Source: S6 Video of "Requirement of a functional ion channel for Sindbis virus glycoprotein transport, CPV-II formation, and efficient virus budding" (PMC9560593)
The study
The authors delete, replace or fluorescently tag 6K, a small membrane protein of Sindbis virus (an alphavirus) thought to form ion channels, and test what it does during virus assembly in cultured cells.

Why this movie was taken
It is part of the work on where 6K is found in living cells. BHK-15 (baby hamster kidney) cells were electroporated with RNA of a dual-labelled virus and imaged 12 h later. Red is mCherry fused to the viral envelope glycoprotein E2; green is miniSOG fused to the N-terminus of 6K. Both proteins come from the same viral polyprotein, and the virus can still make TF, the frameshift product of the 6K gene. Pixels with both signals look yellow to orange. There is one merged panel, from a confocal microscope with a 60x oil objective. The printed clock runs from about 7 s to 5 min 6 s over 290 frames, so about 1 s apart. Scale bar 10 µm.

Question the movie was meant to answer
Where are 6K and E2 in the living cell, how do they move, and how far do their locations overlap or differ?

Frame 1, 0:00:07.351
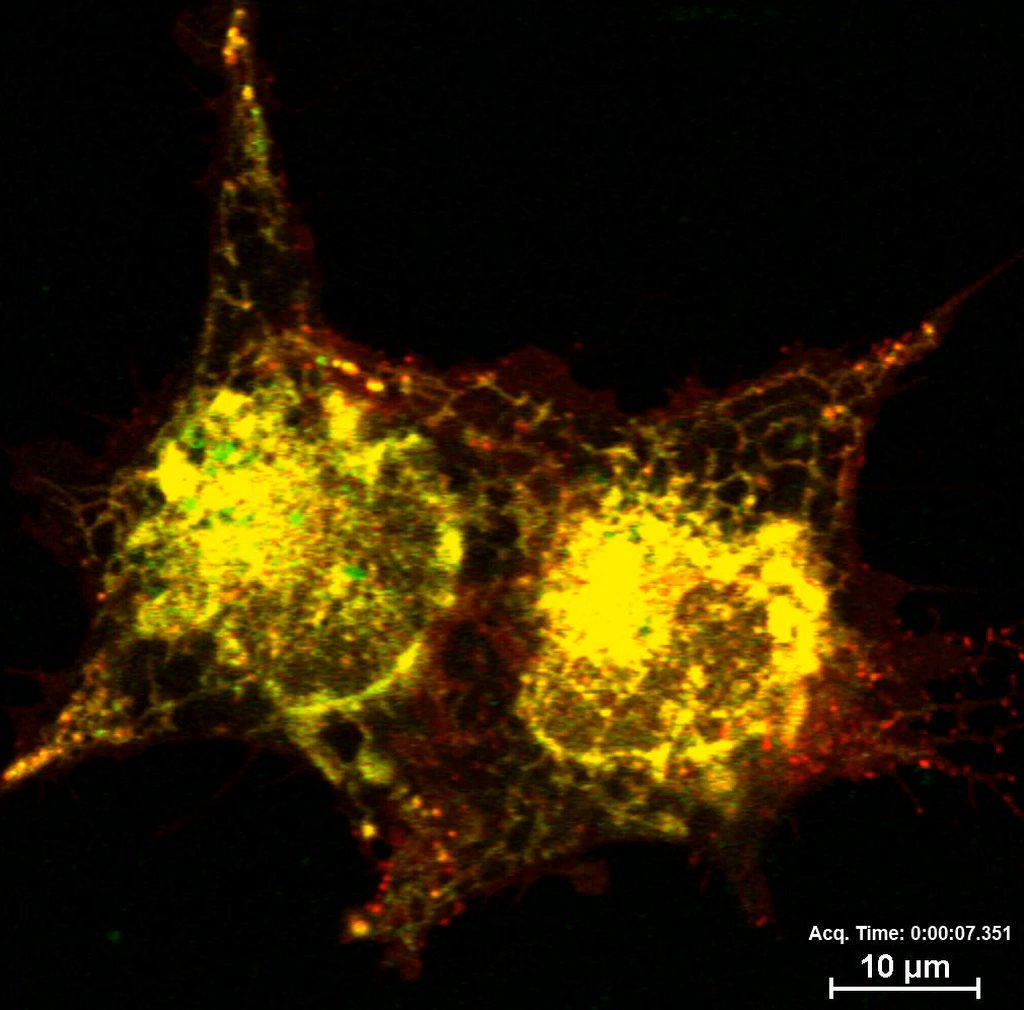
Two neighbouring BHK cells, 12 h after receiving Sindbis RNA, are devoting their secretory pathway to making viral envelope. Alphavirus structural proteins are known to be translated as one polyprotein: capsid cuts itself free, and the rest threads into the ER, where signal peptidase releases 6K from its glycoprotein neighbours. E2, paired with E1, then travels through the Golgi to the plasma membrane, where nucleocapsids bud. In cells infected with the related Ross River virus, 6K stays with an ER marker while E2 also reaches the surface [PMC12197650]. The two proteins start together, so the movie asks whether 6K follows E2 all the way.

Here, miniSOG-6K and E2-mCherry share the ER, seen as thin tubules with three-way junctions reaching into the cell processes and as a rim around each nucleus. Both are densest beside and over the nuclei, probably in ER and Golgi, though saturation there hides their true ratio. They part toward the edge: E2 dominates the faint surface sheet, where the 6K-to-E2 signal ratio is only about a fifth of that in the ER, and also the fine protrusions and many peripheral puncta, which could be transport carriers, endosomes or clustered virus at the surface. Other puncta in the processes carry both proteins, so some 6K probably leaves the ER. A few 6K-rich patches with little E2 lie within the perinuclear mass, mainly in one cell, and smaller ones lie in the upper and lower-left processes and in the right cell's ER network; their identity is unclear. One frame cannot show which structures move.

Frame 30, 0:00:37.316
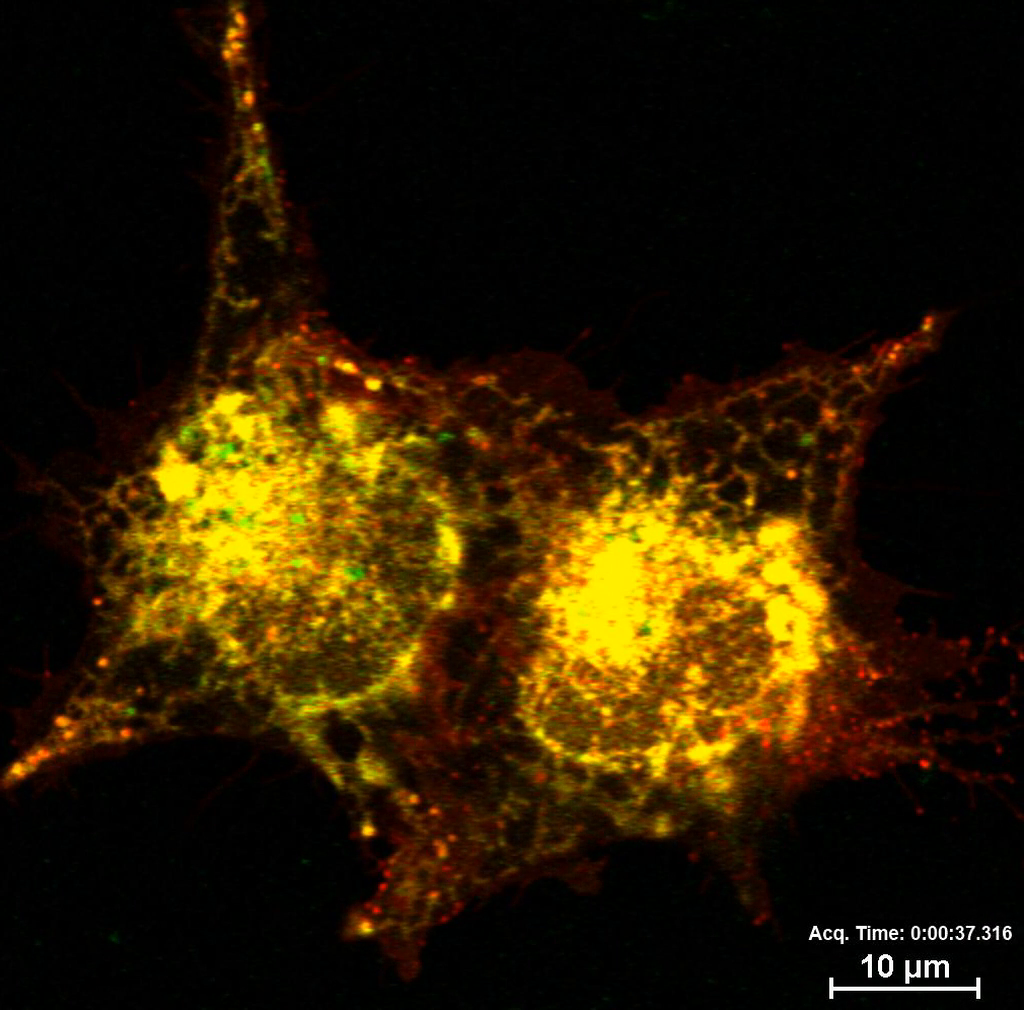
Over these 30 s the ER keeps remodelling while still carrying both proteins. In the process of the right-hand cell, tubules shift and the polygons between them change shape, as ER does when motors and membrane fusion rearrange it. Because miniSOG-6K and E2-mCherry move with the same tubules, most 6K is probably resident in this membrane.

The 6K-rich structures of the processes are less settled. In the upper process, a 6K-rich streak creeps almost 2 µm toward the cell body, while a compact 6K-rich spot nearer the tip shifts about 1 µm and then holds. In the lower-left process, the two early 6K-rich spots blur away and another sharpens beside them, either by moving or by entering focus. The patches over the left-hand nucleus stay almost in place, and a small one appears at that nucleus's upper edge.

The E2-rich puncta along the right-hand cell's protrusions mostly hold position, which fits surface clusters or tethered endosomes better than carriers in steady transit.

The right-hand cell's long E2-bearing protrusion fades back toward its base, either retracting or leaving the focal plane. The perinuclear mass looks less 6K-rich in the left cell; miniSOG bleaching could explain that without any 6K leaving.

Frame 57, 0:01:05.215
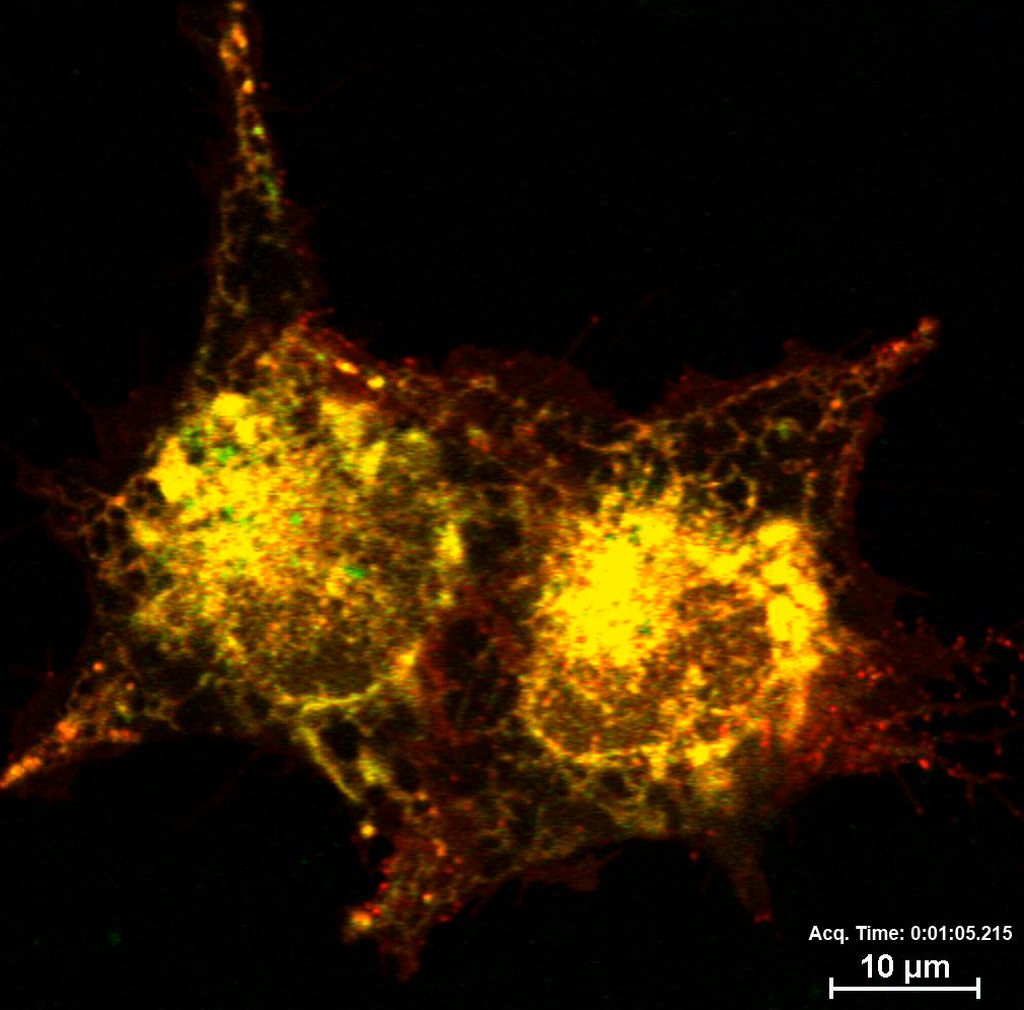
The ER network keeps rebuilding itself while the 6K-rich patches beside and over the left-hand nucleus barely move, so these patches behave like anchored structures, not carriers in transit. Around them the tubules keep shifting: the mesh in the left cell's upper process opens out, and below its nucleus the ER around a gap draws into narrower strands. miniSOG-6K and E2-mCherry still follow the same tubules throughout.

Peripheral 6K structures are more mobile. The 6K-rich streak in the upper process creeps roughly another 2 µm toward the cell body, slowly enough for a drifting strand of ER as well as for motor transport, while the compact spot nearer the tip holds its place. In the right cell's ER network, a 6K-rich patch shifts by 1–2 µm. The small patch at the left nucleus's upper edge becomes hard to see but stays detectable in place.

The ER of both cells loses 6K signal relative to E2. A decline this widespread favours miniSOG bleaching over 6K export. E2-rich puncta along the right-hand protrusions still mostly hold position, again fitting surface or tethered pools.

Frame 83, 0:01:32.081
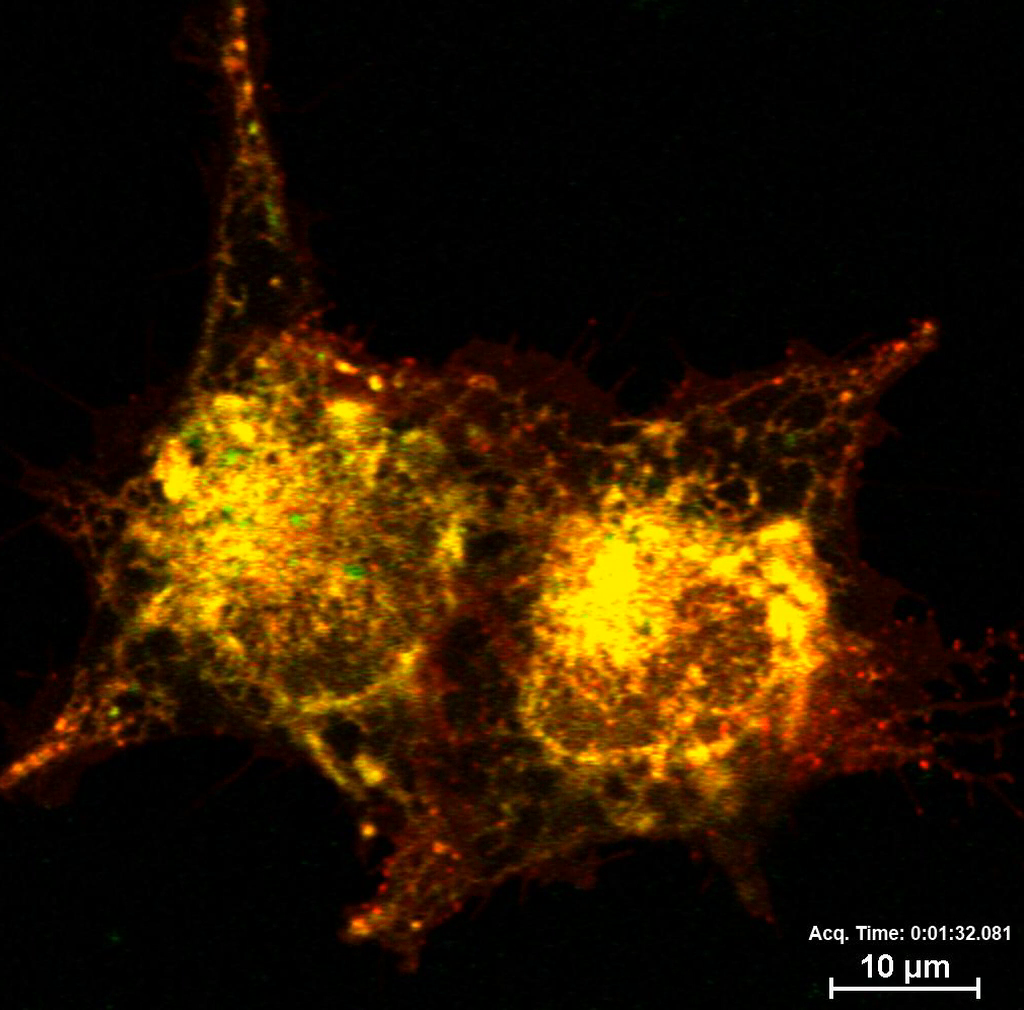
The ER is being redistributed at the edge of the left cell without separating its two viral cargoes. Below and to the side of that nucleus, dense ER opens into wider gaps bordered by strands, while the membrane beside the nearby gap gathers into a compact knot. In the right cell's upper network, shared membrane likewise condenses into a small bright body that starts to shift toward the outer protrusion. miniSOG-6K and E2-mCherry stay together in these membranes, supporting a shared ER pool that cell motors and fusion proteins probably reshape.

The 6K-rich patches over the left nucleus remain nearly fixed for another 27 s, again arguing against long-range carriers. The central one has lost only about 6% of its signal since the start, while the field as a whole has lost almost a quarter. It could hold protected or slowly exchanging 6K, but autofluorescent lysosomes would also resist bleaching and lack E2.

A small punctum carrying both proteins shows up in the upper process within about 10 s, then stays put: a carrier that stopped, or a structure entering focus. In the lower-left process, a 6K-rich spot with some E2 becomes clearer, but its route is not visible.

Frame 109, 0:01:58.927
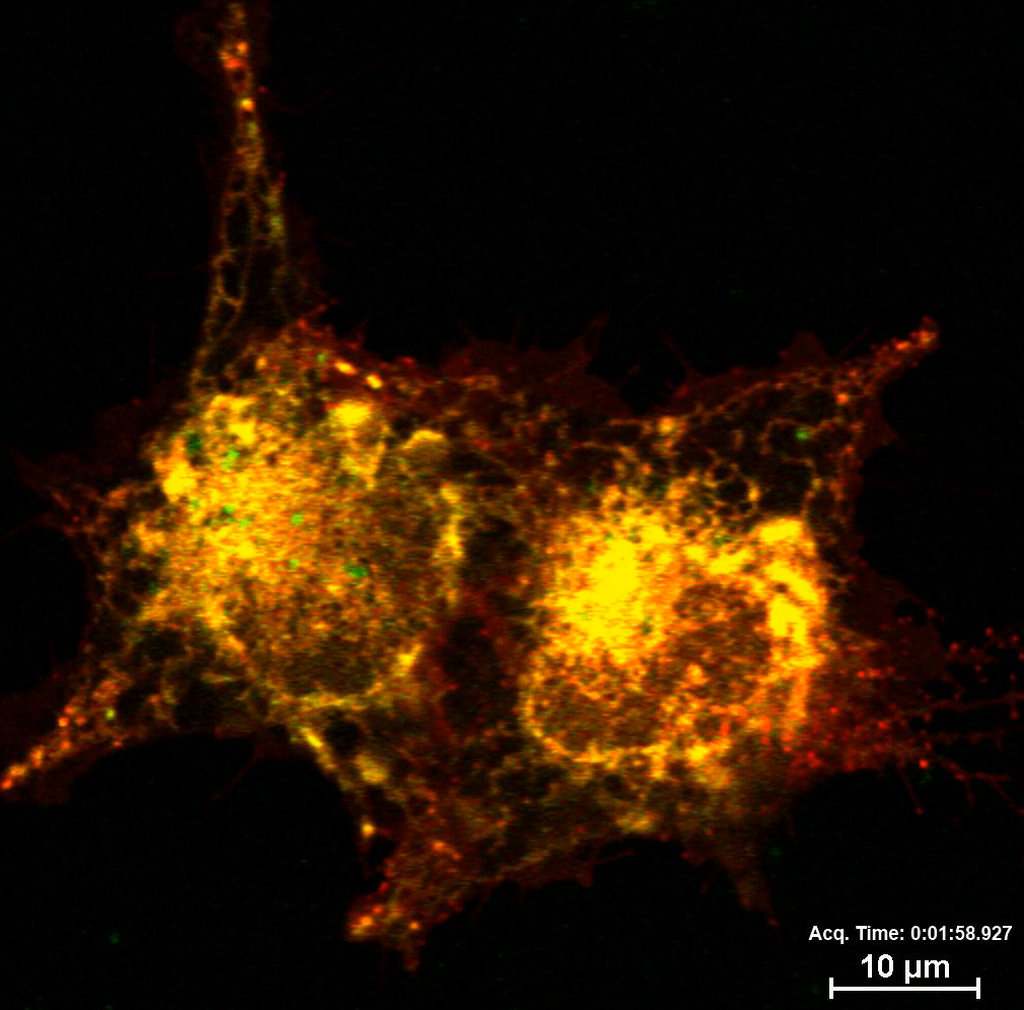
The E2-bearing surface keeps extending independently of the 6K-bearing ER. The broad sheet along the upper margin between the two cells covers about 40% more area than at the start, and smaller E2-positive sheets extend from the right cell's upper margin and beside the tip of the left cell's upper process, probably as actin-driven ruffles, with almost no visible miniSOG-6K. The trace of 6K-channel signal in the broad sheet has faded less than the ER's, so part of it is probably background. This strengthens the case that E2 reaches the plasma membrane while most 6K stays inside, though weak 6K could go undetected.

The ER in the upper process has rearranged into ladder-like loops carrying both proteins, and beside them the 6K-rich streak slides another 1–2 µm toward the cell body, now some 5–6 µm from where it began. An arc of shared membrane brightens at the upper edge of the left nucleus.

In the right cell's network, a faint 6K-rich patch becomes compact and bright and ends about 1 µm away, with little E2. Brightening while 6K fades elsewhere suggests it entered focus or condensed. The lower-left 6K spot and the patches over the left nucleus barely move. The two-protein punctum in the upper process is gone, so its pause was brief or it left focus.

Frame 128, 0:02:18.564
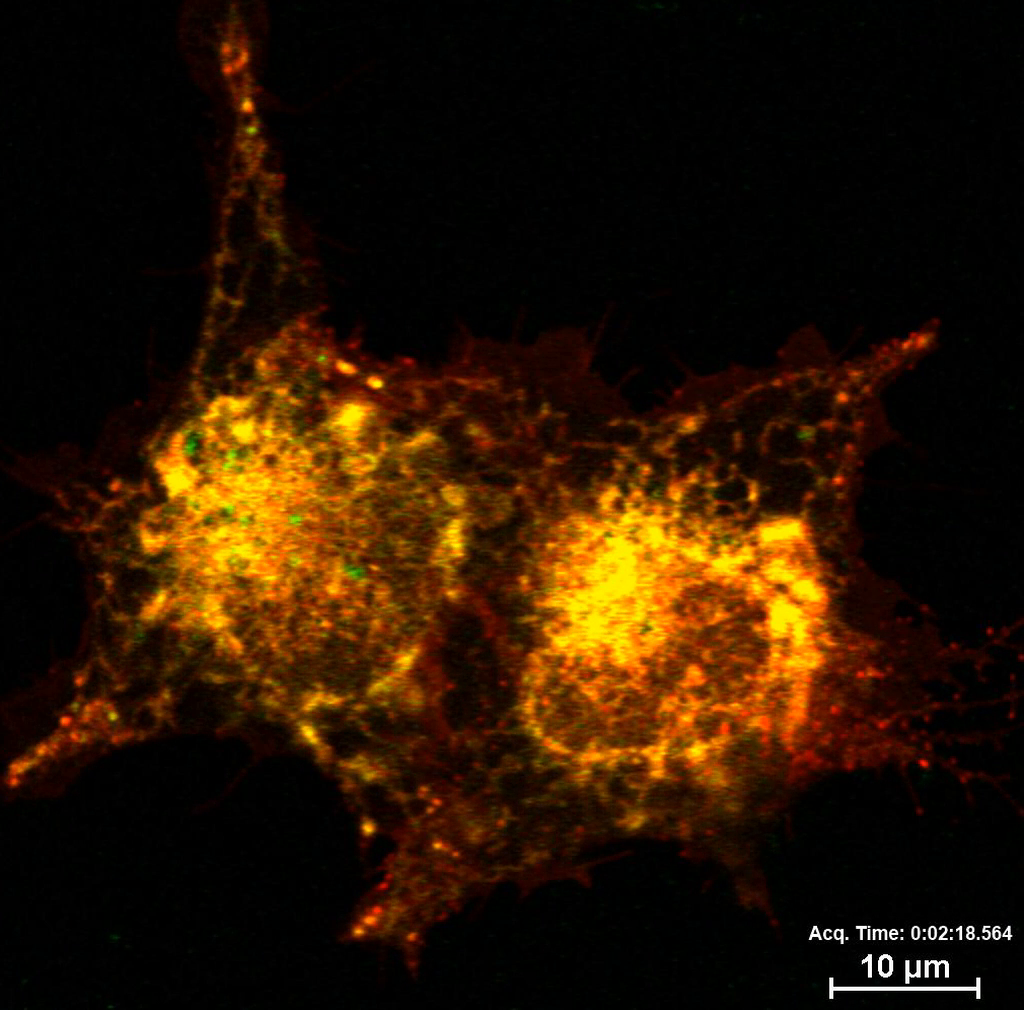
The ER around the left nucleus is being remodelled while its 6K-rich patches stay put. The shared-membrane arc at the upper nuclear edge flattens and fades, the lower rim becomes less continuous, and a fine mesh carrying both proteins spreads over what was a darker nuclear area. ER may be sliding across the nucleus, or the cell may have shifted slightly in depth. The largest patches keep their positions and shapes, so any such shift is small, and they do not flow with the surrounding network.

In the right cell's network, the compact 6K patch dims but stays distinct and almost in place, so it is a lasting structure whose brightness varies, probably with focus as well as bleaching. The nearby compact body carrying both proteins moves about 1.5 µm toward the outer protrusion. In the upper process, the compact 6K-rich spot below an E2-bright punctum holds near its early position, while the 6K-rich streak slides another 1–1.5 µm toward the cell body and weakens.

Along the upper margin, the E2-bearing ruffle broadens from a pointed edge into a blunt lobe, still without visible 6K, again separating the surface pool from the shared ER.

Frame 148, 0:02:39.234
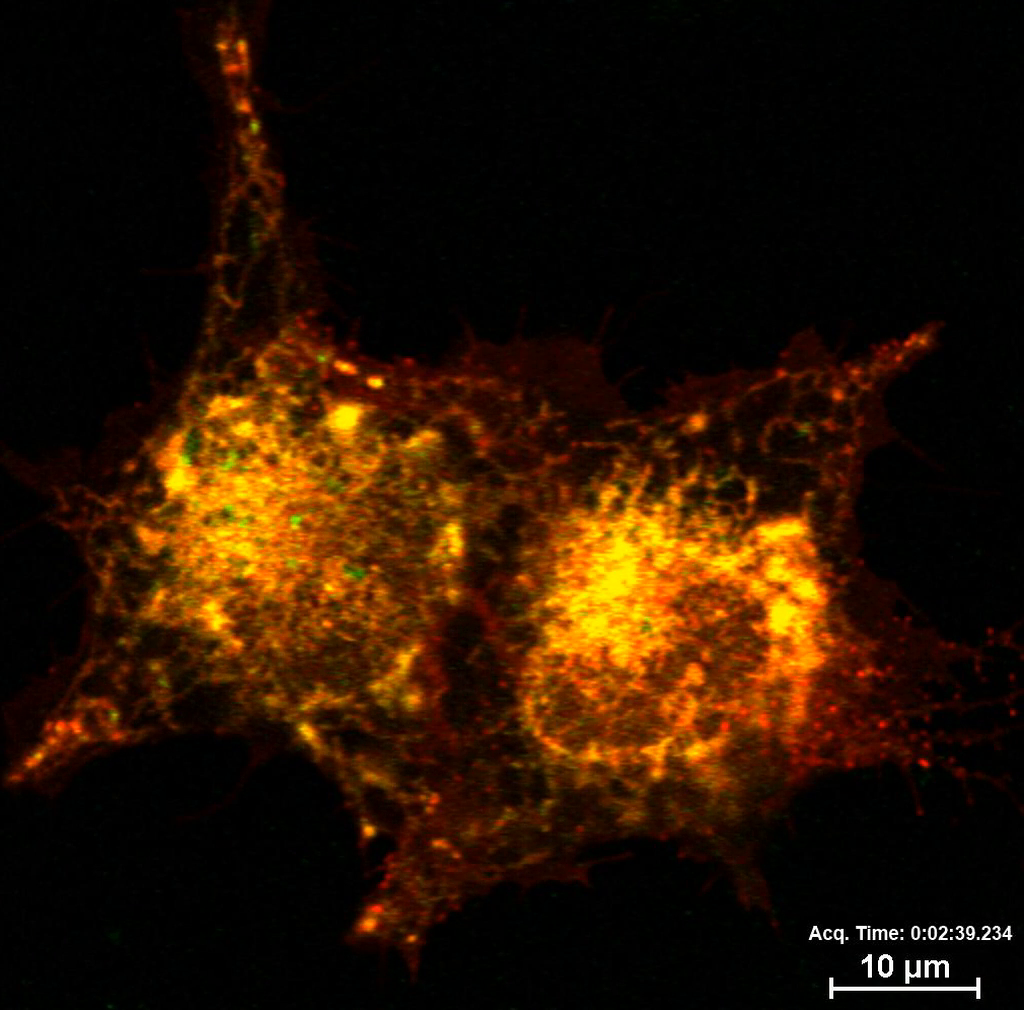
The left nucleus's lower ER rim breaks into clumps, and a rounded body carrying both proteins forms beside it, while the 6K-rich patches over that nucleus stay anchored. These bodies may be ER folding into sheets or stacks, or membrane coming into focus. Above the nucleus, the shared membrane mass that has been shrinking gradually is now a compact body about 2 µm across. In the right cell's upper network, the moving two-protein body slows and rounds up. None of this separates miniSOG-6K from E2-mCherry.

Several 6K-rich patches over the nucleus hold position, though some dim and the one at its upper left becomes fainter, as continued bleaching would predict. In the upper process, the compact 6K-rich spot persists, but the inward-moving streak stops and fades about 7 µm from where it began; at the end a diffuse 6K-rich patch lies beside its last position, perhaps the same structure. In the lower-left process, E2-rich puncta crowd together while the nearby 6K spot dims in place. That could be bleaching or a focus change, so it is not evidence of sorting. The E2-bearing ruffles still lack visible 6K.

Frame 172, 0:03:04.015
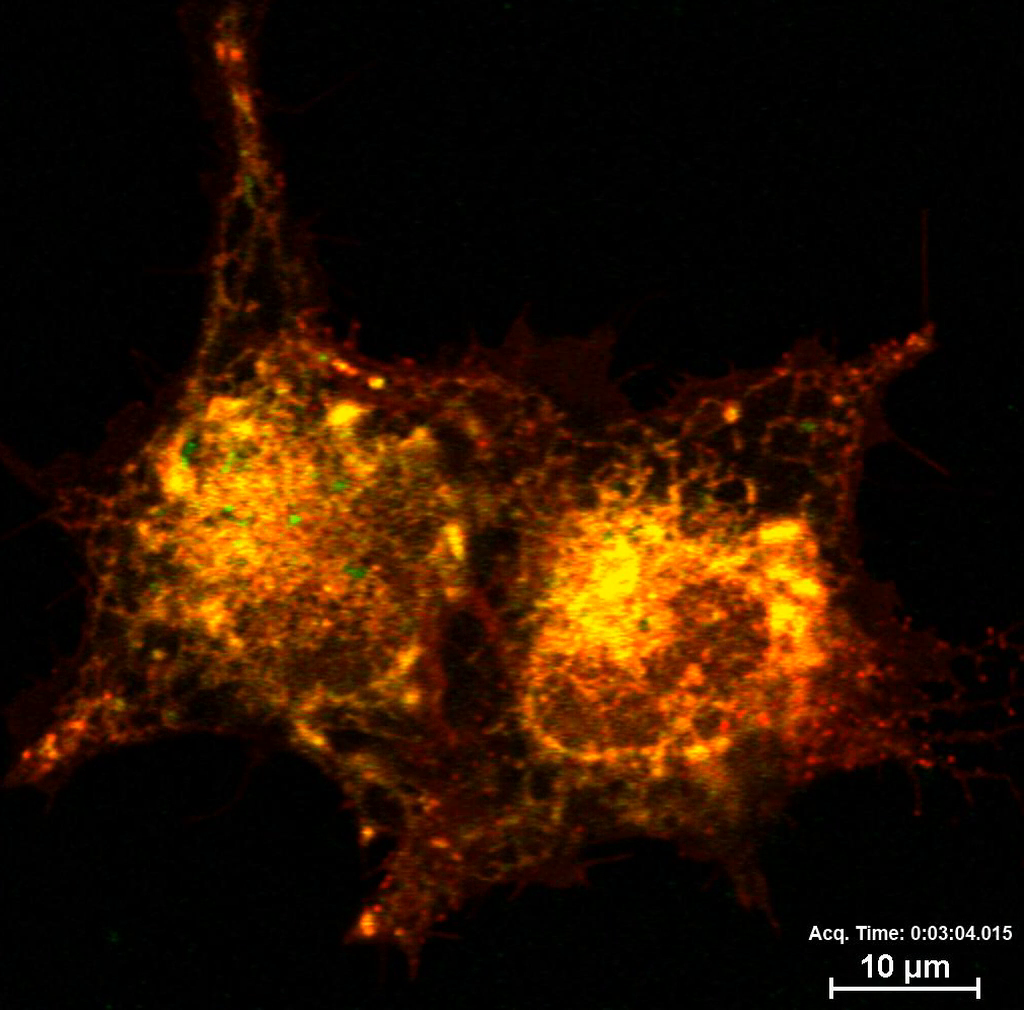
Peripheral cargo now moves faster, and outward. In the right cell's upper network, the compact body carrying both proteins slides about 2 µm farther toward the outer protrusion, mostly over 10 s, blurring before it rounds up again; with its earlier advances it has covered more than 5 µm. This stop-and-go course fits a carrier or a mobile ER knot better than simple folding. In the upper process, a 6K-rich streak shifts stepwise away from the cell body by some 3–4 µm, faster than the earlier inward slide. If this is the streak that had stopped, its movement has reversed, consistent with opposing microtubule motors or a strand of ER that extends and retracts. The compact 6K-rich spot nearer the tip, steady until now, dims within about 10 s.

The 6K patches over the left nucleus remain anchored, and the upper-left one is clear again, so bleaching alone did not cause its fading.

From the right cell's upper tip, an E2-bearing filament about 8 µm long becomes visible within about a second, its far end first, so it probably swung into focus rather than grew. The nearby ruffle develops spikes; neither carries visible 6K.

